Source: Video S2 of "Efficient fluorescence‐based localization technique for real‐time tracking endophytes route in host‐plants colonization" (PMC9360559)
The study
The authors put fluorescent-protein plasmids into four Bacillus strains used as biological control agents, soak seeds of Arabidopsis or sweet sorghum in them, and look for the bacteria in the seedlings by fluorescence microscopy and PCR.

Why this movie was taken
It is one of four similar movies, one per strain. It shows a root of a 7-day-old sorghum seedling (variety Topper 76-6) whose seed was soaked in strain PRT (Bacillus subtilis) carrying plasmid pBSU101. Green is the eGFP channel (FITC filter; excitation 490 nm, emission 525 nm); eGFP is the marker for the bacteria. Single view, with no uninoculated control alongside. Keyence epifluorescence microscope, whole seedling under a coverslip. The computer monitor was filmed with a hand-held phone, so screen edges and on-screen items may appear, and phone, stage or focus changes may shift the picture. Real frame interval and scale are not given.

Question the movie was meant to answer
Where is green signal seen in or around the root, and does any of it change position over time?

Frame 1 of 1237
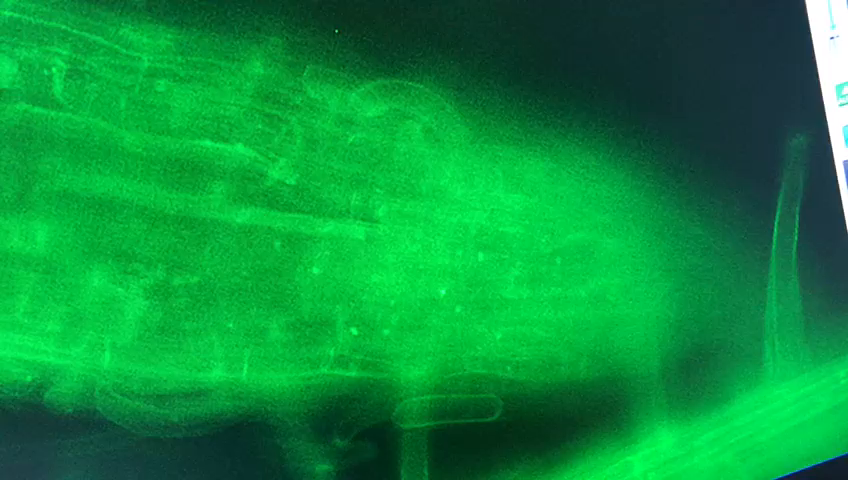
A sorghum root is being searched for *Bacillus subtilis* PRT, applied to the seed a week earlier. The root grows from a tip meristem sheathed by a cap that sheds cells and mucilage, while further back epidermal cells push out hairs to absorb water and ions. In other plants, exudates draw bacilli to these surfaces, and some enter through cracks where lateral roots emerge, or between loosened cells. The movie asks where eGFP-carrying bacteria sit and whether they move.

The main root tapers to a blunt end, probably its tip, with long cell files running along it. A walled, elongated cell lying free beside it, and curved cells peeling from the flank, are probably shed cap or epidermal cells, or hairs. A neighbouring root bears a hair whose two side walls are sharp and whose interior is dim, with no distinct bacteria resolved.

Most signal is diffuse through the tissue or follows walls. Lignin and wall-bound flavonoids in other plants fluoresce in this range under blue light, whereas ferulate is mainly a weak, ultraviolet-excited blue emitter (PMC7288016). Without an uninoculated control this glow therefore cannot be credited to eGFP. The small bright puncta over the root are better candidates for bacteria, but could be plant organelles or wall deposits. One frame cannot show movement; independent displacement of puncta relative to the walls would be informative.

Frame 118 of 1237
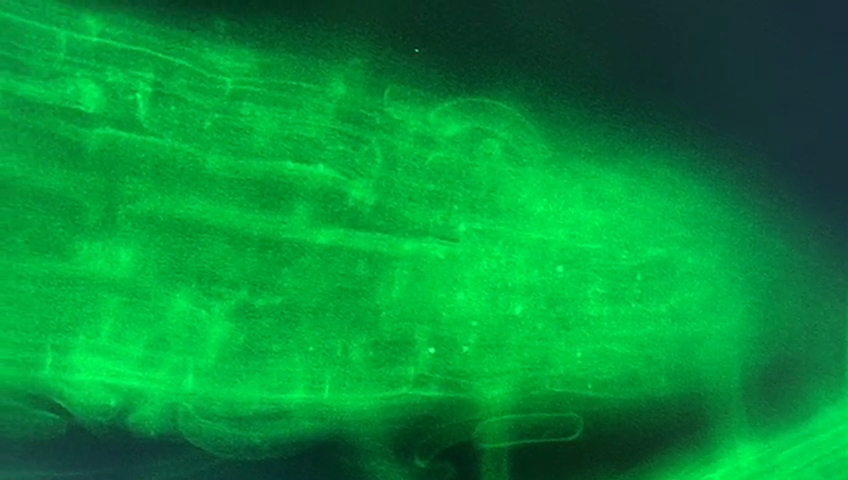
Most puncta stay fixed relative to the plant cells, but one over the middle of the tip has begun to creep. It sits about a tenth of the loose walled cell's width further shootward by the end, while the brightest punctum and several others keep their places against the walls. The root shows no resolvable growth, and no new cell visibly detaches; the shift of the whole scene is the phone's.

The microscope's picture on the monitor changes only in steps, here near frames 16 and 82, so the root is sampled just three times. The creeping punctum moves at the second step and is still between steps. Freely swimming, flagellated *B. subtilis* would scatter between such pictures, so the fixed puncta argue against swimmers; bacteria held in matrix or mucilage would stay, but so would wall deposits. The creeping one is too slow for swimming. A particle or bacterium drifting in mucilage, or a plastid shifting inside a cell, could do this. The tissue's brightening is shared by walls and diffuse glow, so it is probably camera exposure rather than increased eGFP.

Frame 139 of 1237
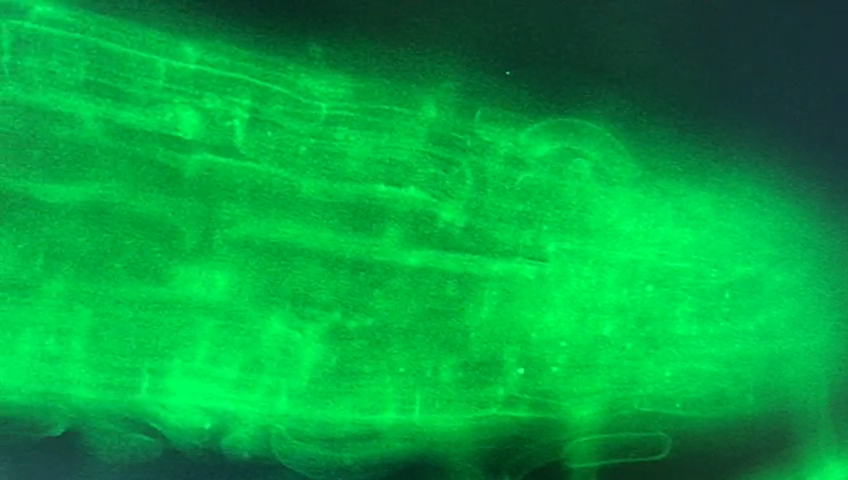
This interval cannot show whether the candidate bacteria move, because the monitor displays a single microscope picture throughout. The puncta, the cell walls, the bulging surface cell, the loose walled cell and a bright speck in the surrounding medium all travel together as the phone shifts. The absence of swimming or jitter is therefore uninformative; the speck could be debris, a held bacterium or a mark on the screen.

The tip glows more evenly than the long cell files behind it, where walls stand out against dimmer interiors. In roots generally, meristem cells are small and rich in cytoplasm, while elongated cells are mostly vacuole, so plant anatomy and out-of-focus light could produce this contrast without bacteria. Some tip puncta lose contrast as that glow brightens, which is not evidence that cells left or lost eGFP.

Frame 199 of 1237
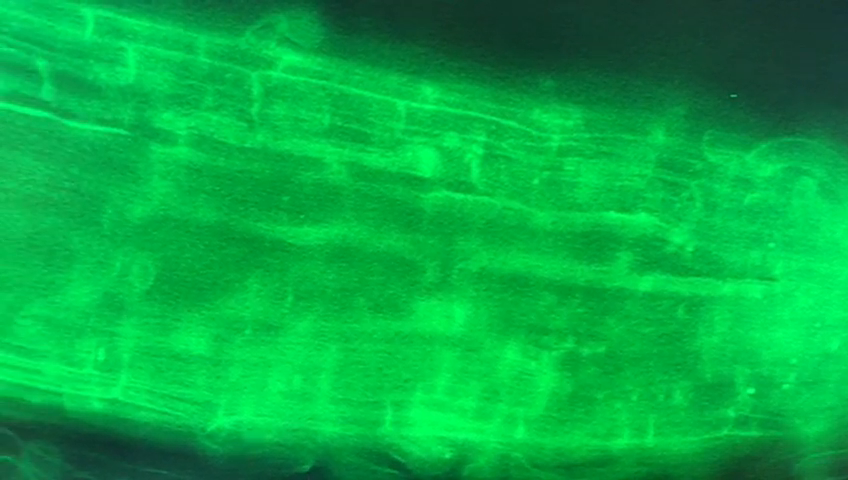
Most candidate bacteria keep their places, but the creeping punctum over the tip steps shootward again when the picture is renewed near frame 150. It is now displaced by about a fifth of the loose walled cell's width, while the neighbouring puncta shift less. That is consistent with slow drift of one object, not swimming. Otherwise the view travels shootward from the tip, so position along the root now stands in for tissue age rather than elapsed time.

The older tissue coming into view has rectangular cells in long files, with longitudinal and cross walls brighter than most interiors. This is the pattern expected of vacuolated cells that have elongated and whose walls may be accumulating phenolics. Bacteria growing along cell junctions could also trace walls, but should look beaded or patchy; the sharpest lines here are smooth and continuous, favouring wall autofluorescence. Fewer distinct puncta are resolved here than near the tip, although focus and glow limit that comparison. A rounded cell on the upper flank may be a loosening epidermal cell or a young hair, with no resolvable bacteria in it.

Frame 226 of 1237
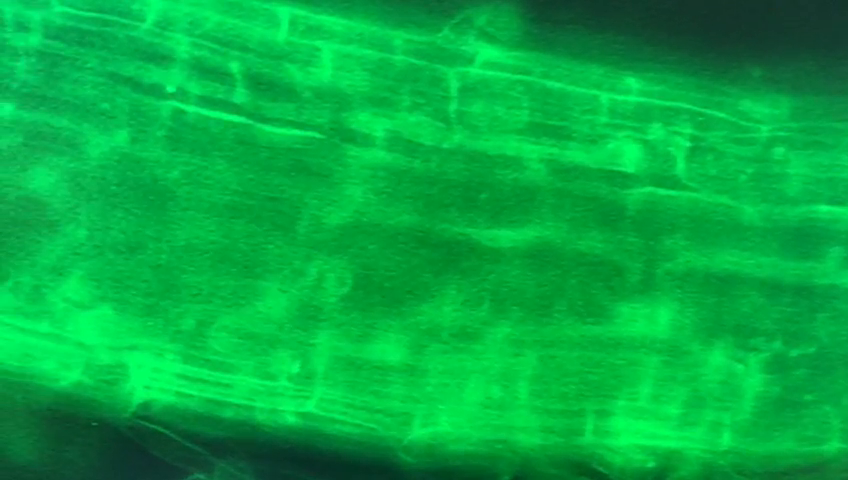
The root shows no growth or bacterial movement here. The rounded cell on the upper flank, the small ring-shaped outline in the middle of the root and the cross walls beside them keep their spacing, so the view has only travelled further shootward into older tissue.

The epidermis now appears to be entering its hair-bearing zone, since fine paired lines leave the lower flank and run obliquely into the medium, probably the side walls of a root hair. In grasses generally, hairs grow out once epidermal cells have nearly finished elongating, which makes a young hair somewhat likelier for the rounded upper cell, though a loosening cell still fits. Hair bases are a known bacterial attachment site in other plants, but the patch around this one is a smear merging with continuous file walls, with no separate rods or beads. Stacked walls and out-of-focus tissue at the root's edge could explain it. One compact spot near the end of a bright longitudinal wall is a better candidate for bacteria, though a wall deposit would look the same.

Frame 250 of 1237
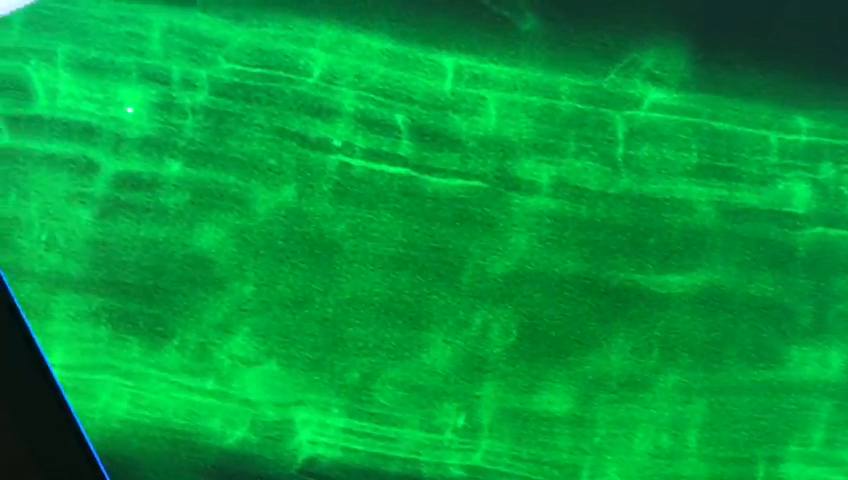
The root and its candidate bacteria cannot be tested for movement here, because one microscope picture stays on the monitor throughout. The rounded cell on the upper flank, the ring outline, the cross walls and the compact spot beside the bright longitudinal wall keep their spacing, and the monitor's edge shifts in step with them, so this displacement came from the phone. The overall dimming affects walls and interiors together and is probably exposure, not loss of eGFP.

The newly visible shootward tissue has epidermal or outer cortical cells with dim interiors bounded by broad, brighter walls. That fits large vacuoles, and argues against dense eGFP-bearing bacteria filling these cells, though sparse ones could be missed.

One intense, compact point within a local glow also holds its place among these cells. An attached *B. subtilis* cluster or a fluorescent wall deposit could look like this. Because tissue and monitor moved together, an on-screen mark is equally possible; moving the specimen under the microscope would separate these.

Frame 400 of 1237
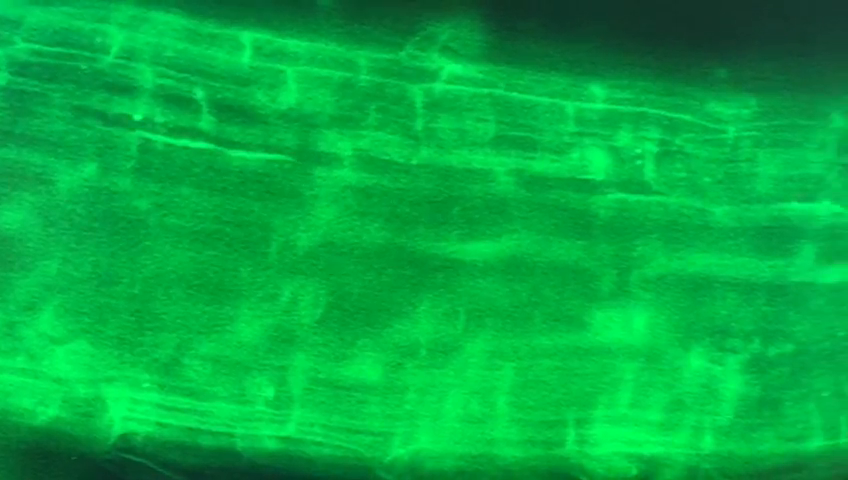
The larger candidate bacteria stay in place across two renewals of the microscope picture, near frames 286 and 352. The compact spot beside the bright longitudinal wall, the intense point, the rounded flank cell and the cross walls keep their positions, which fits attached *B. subtilis*, wall deposits or, for the intense point, a screen mark. One much tinier point over an older cell file is present only between those two renewals and absent before and after. It may be something small passing through focus, including a bacterium, or noise in one exposure; a single picture cannot distinguish them. The late, faster shift is the phone swinging tipward.

Along the lower flank, some epidermal or outer cortical cells glow as broad blocks between cross walls, while neighbours are dimmer. Such cell-to-cell differences could come from phenolics, denser cytoplasm, damaged cells or overlapping out-of-focus layers. Bacteria filling the cells would also brighten them, but no rods or clusters are resolved inside. A few tiny puncta near a cross wall in the upper files are more plausible candidates. The fine streaks across the interior are probably screen texture, not swimming cells.

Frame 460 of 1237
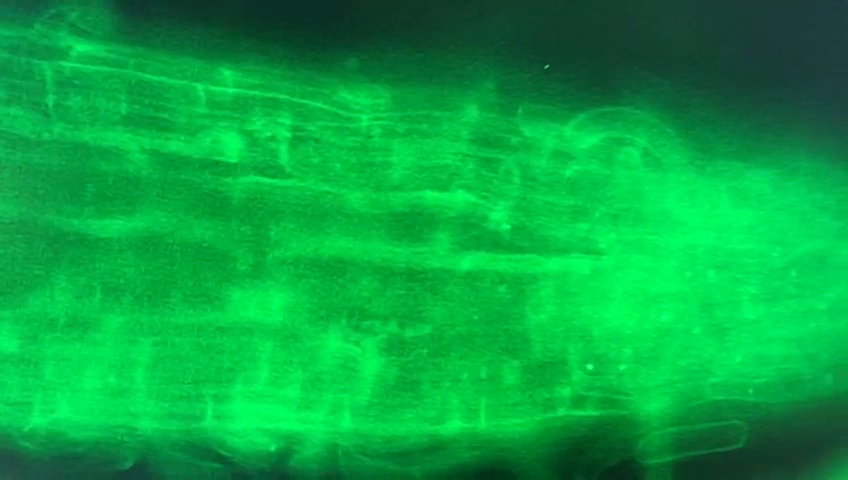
Back at the tip, most candidate bacteria return in their old layout, but the creeping punctum over the middle of the tip has gone further. It is faint, and now lies about a third of the loose walled cell's width shootward of where it began, while the brighter punctum beside the lower flank and those farther into the tip stay close to their places against the walls. One object has therefore drifted slowly on its own, as a particle or bacterium in mucilage or a shifting plastid might; the rest fit attached bacteria or fixed deposits. The speck in the medium again lies off the opposite flank.

The long, dim-centred cells give way to the tip glow across a fairly abrupt, rounded border that blurs their walls. That probably marks dense meristem or overlapping cap tissue and mucilage, with out-of-focus light adding to it. A bacterial film in mucilage could also glow, but no rods are resolved in the haze.

Just shootward of this border, a small clump at the end of a cell file and a patchy, beaded trace nearer the lower flank look less wall-like than the continuous lines. Both stay fixed to the tissue, making them reasonable candidates for lodged *B. subtilis*, though wall deposits or cell debris remain possible.

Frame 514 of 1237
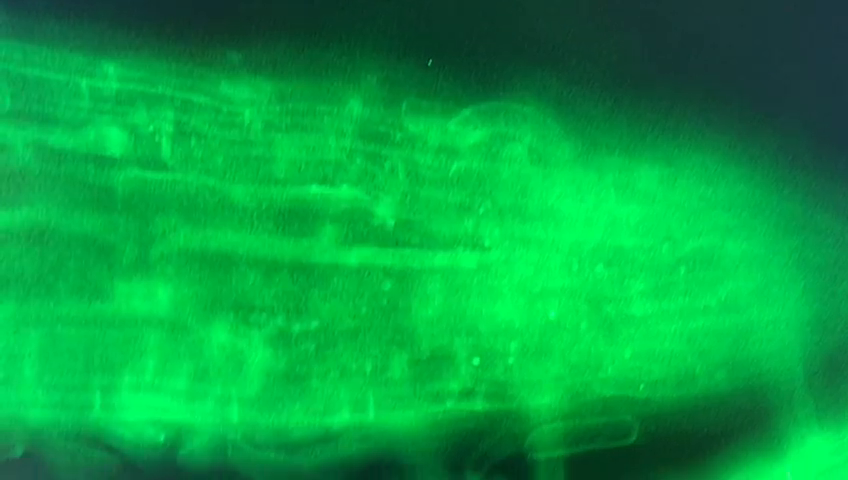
The fixed candidate bacteria hold their arrangement while the view drifts tipward. The microscope picture is renewed once, near frame 487, and the two puncta near the lower flank, the loose walled cell and the speck in the medium keep their places across it, so no swimming or growth is seen. The creeping tip punctum stays displaced, with at most a slight further shift.

The cell walls behind the tip soften late in the interval while the displayed picture is unchanged and the phone is moving quickly, so this is smear rather than a change of plane, and says nothing about the depth of the puncta. Their scattered layout departs from continuous wall lines and modestly favours lodged *B. subtilis*, though plastids and isolated deposits fit too. The brightest is roughly a quarter as wide as the loose cell. If that cell is of usual plant size, it would be several micrometres across: larger than one bacillus, so a cluster, an organelle or a blurred single cell.

The whole rounded tip is now in view, with a smooth haze and no resolved bacterial halo.

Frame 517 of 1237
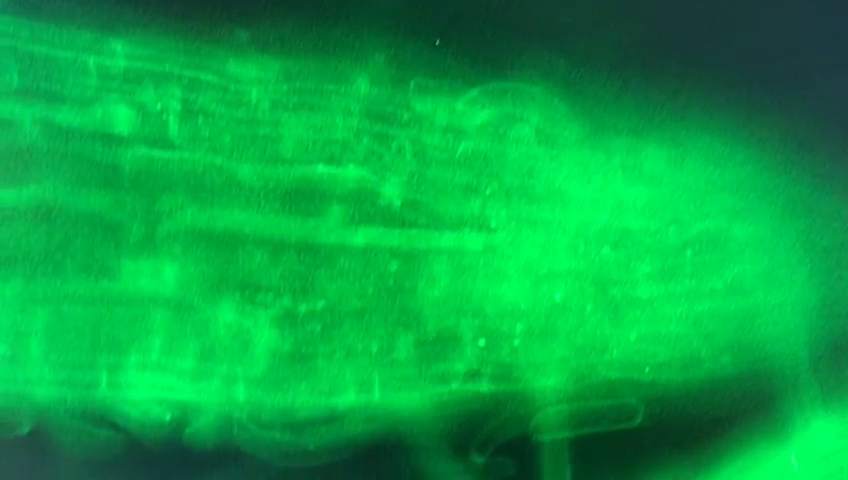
The root and its candidate bacteria did not visibly change: the paired puncta, the loose walled cell, the cross walls and the speck in the medium all shift together. The monitor is showing the same microscope picture in both views, so this neither supports nor weakens the case against motility.

Behind the tip, one short block of signal stays sharply rectangular, with its edges in line with the neighbouring cell walls. This suggests that the glow belongs to a single plant cell, perhaps one with denser cytoplasm, more phenolics or damage, or to two overlapping cells. Bacteria spreading between cells would more likely follow the junctions, though a bacteria-filled cell cannot be excluded without resolved rods. The short bright bars along the lower flank also stay put and run across the cell files, so they are probably cross walls seen edge-on rather than individual bacteria.

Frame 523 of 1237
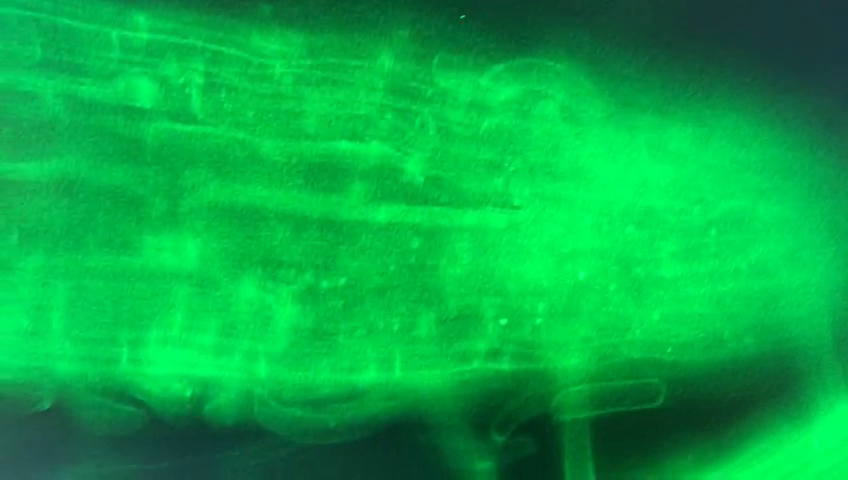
The root and its candidate bacteria show nothing new: the paired puncta, the beaded row behind the tip, the loose walled cell and the speck in the medium all shift together by about the same amount as the phone moves over an unchanged microscope picture. The interval therefore carries no evidence about motility.

The beaded row keeps its order and spacing, lying within a dim region rather than on a sharp wall. Lodged *B. subtilis* microcolonies could look like this, as could plastids or small wall deposits. The beads' slant changes along with the surrounding texture, so their apparent rod shape is probably blur, not bacterial form.

A narrow dark sliver beside the end of a bright longitudinal wall also stays with the tissue. It may be an air-filled space or a small split between cell files. Bacteria can enter other roots through such gaps, but no distinct puncta line this one.

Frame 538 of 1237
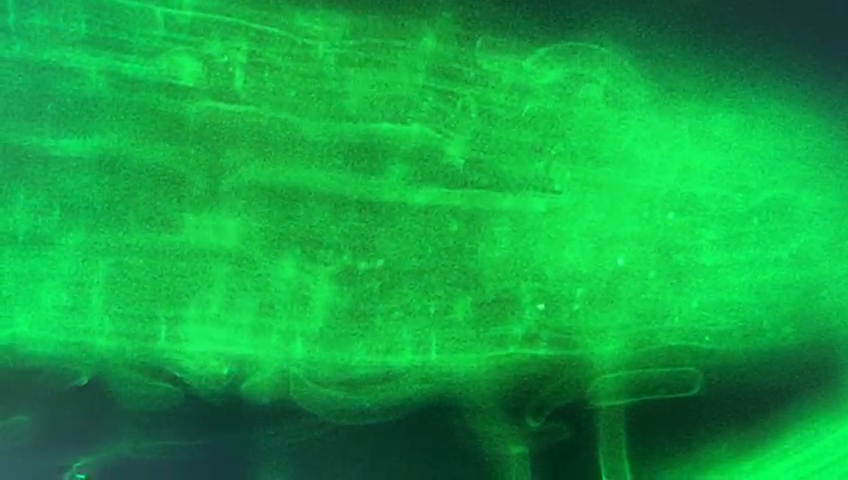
The root and its candidate bacteria again cannot be tested for movement, since the microscope picture on the monitor has not been renewed. The paired puncta, the beaded row, the dark sliver and the loose walled cell keep their spacing as the view shifts. The rectangular cell and the blocks along the lower flank dull together with the dim tissue around them; this is probably camera colour or exposure adjustment, not loss of eGFP. Several tip puncta stand out better as the haze softens, so their contrast is a poor guide to bacterial number.

More of the medium beside the older flank is now in view, with faint hair-like outlines and a compact bright body. The body entered with the shifting view rather than swimming in. It could be bacteria held in mucilage on a hair, a bent hair wall or debris; no rods are resolved. The hair crossing the loose cell keeps sharp walls and a dim interior, giving no sign of dense internal colonization.

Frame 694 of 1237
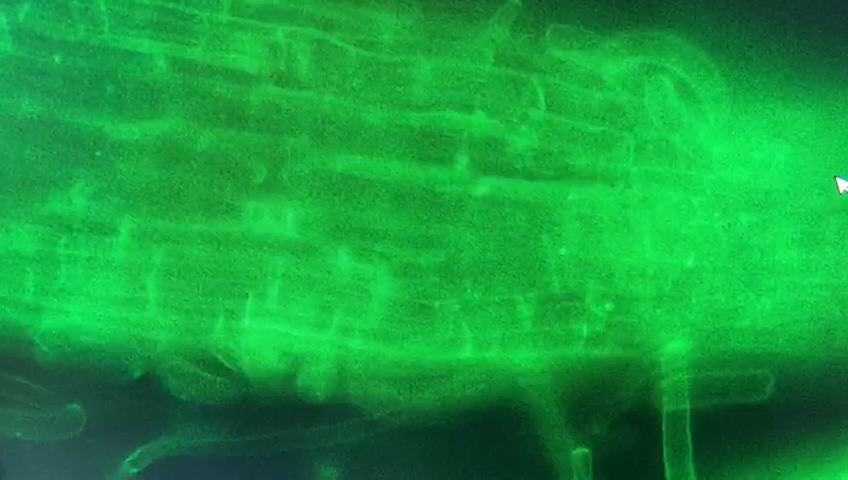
Most candidate bacteria stay put across picture renewals near frames 555 and 622, and the creeping tip punctum ends about two-fifths of the loose cell's width shootward of its starting place. Near frame 688 the renewed picture is at another depth. The puncta fade along with the loose walled cell while hair walls and the cross walls of outer cell files sharpen. The tissue holds its position against the on-screen pointer, so this is refocusing, not swimming, bacterial death or lost eGFP, and it shows that the puncta are in the specimen. One remains as a faint spot, and a broader, ring-like spot lies where the brightest was, probably the same object defocused.

In the new plane, the hair crossing the loose cell has a dim interior and ends in a bright patch over the root's flank. A second hair nearby carries the same bright, rounded end out in the medium, so the patch is more likely the hair's own tip, with curved wall or dense cytoplasm, than bacteria gathered where it meets the root. The compact body beside the older flank now looks like the bent end of a hair, weakening its case as a bacterial cluster. The bulging surface cell near the tip shows nested, curved walls, most likely a bent hair.

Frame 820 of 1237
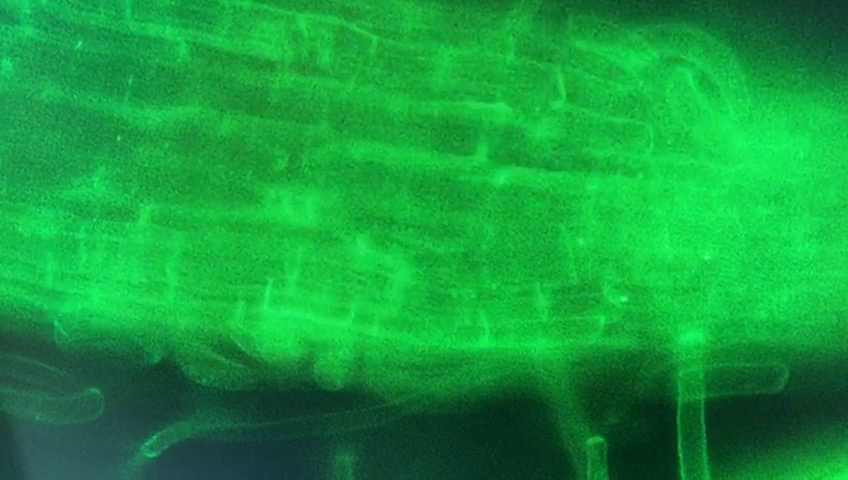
The root and its candidate bacteria show no movement of their own. The hairs, cross walls and two tiny specks in the older upper files keep their spacing, and the pointer slips out of view in step with them, so the phone moved.

A slight refocus midway, when the picture is renewed near frame 757, sharpens cross walls and turns the ring-like spot near the lower flank into a compact, comma-shaped bright spot. Another tip punctum also becomes clearer. Their return supports the reading that the puncta had only defocused, rather than dispersed or lost eGFP. Clustered *B. subtilis*, a plastid or a wall deposit could still produce them.

The hairs have not visibly lengthened. Their walls continue around rounded ends while their interiors stay dim, which fits fluorescent walls or thin peripheral cytoplasm around a vacuole, with no resolved bacteria. The "loose walled cell" has the same parallel walls and closed, rounded end, so it is probably another hair rather than a shed cell. The bright end of the crossing hair persists without resolving into rods.

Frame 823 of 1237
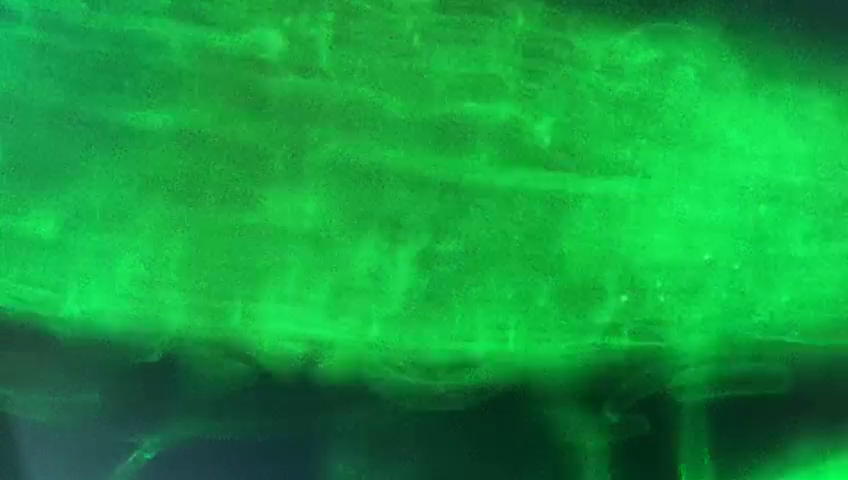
The root is being viewed at a new depth rather than changing. In a single renewal of the microscope picture the hairs, cross walls and flank bulges blur together while the tip puncta sharpen. Growth, hair collapse or bacterial arrival would not blur every wall of one layer at once.

The comma-shaped spot near the lower flank contracts to a compact point, so its earlier shape came from defocus and says nothing about bacterial form. Several smaller points become distinct around it and toward the tip, scattered rather than strung along the walls. That layout suits single or clustered *B. subtilis* on the surface or in mucilage somewhat better than wall thickenings, but plastids and small phenolic deposits still fit.

The closed-ended hair first taken for a loose cell also softens as the puncta sharpen, so the two are not at exactly the same depth. Without knowing the focusing direction, these points cannot be assigned to the root's surface or its interior.

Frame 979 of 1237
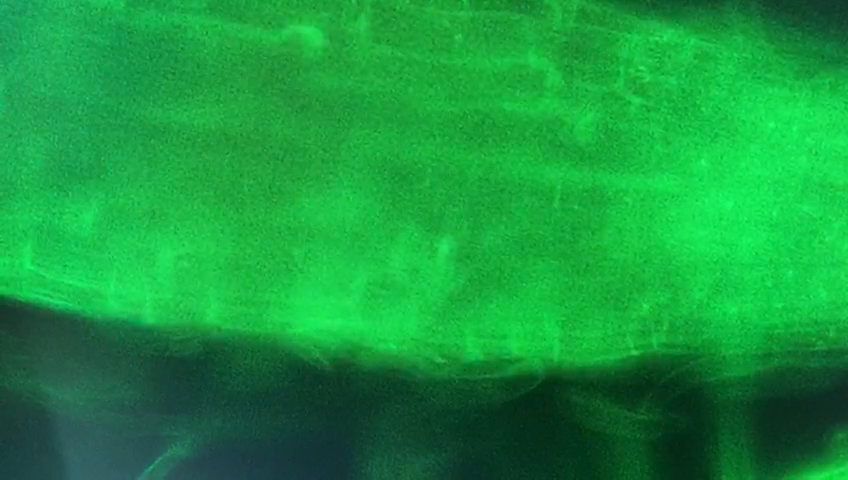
The root and its candidate bacteria are again being sectioned at another depth, with no visible growth or swimming. The puncta near the lower flank hold their places until the picture is renewed near frame 892. They then fade as the long central wall and the rectangular cell blur, while cross walls along the lower flank and in the upper files sharpen. Loss of these puncta is therefore better explained by defocus than by *B. subtilis* detaching or losing eGFP. A different scatter of faint points is visible in the tip at the new depth, so candidates are not confined to one layer.

A roughly cylindrical root has its sharpest side outline near mid-depth, so the new plane is probably closer to the root's middle. That would put the brighter puncta and central wall nearer one face, which modestly favours surface or outer-cell positions, though coverslip flattening weakens this inference.

The short bars along the lower flank recur along the cell files, strengthening their identity as cross walls. Small curved outlines near the upper tip flank probably belong to folded or loosening surface cells. A tiny speck in the upper files stays fixed, but no bacterial film or rods resolve along either flank.

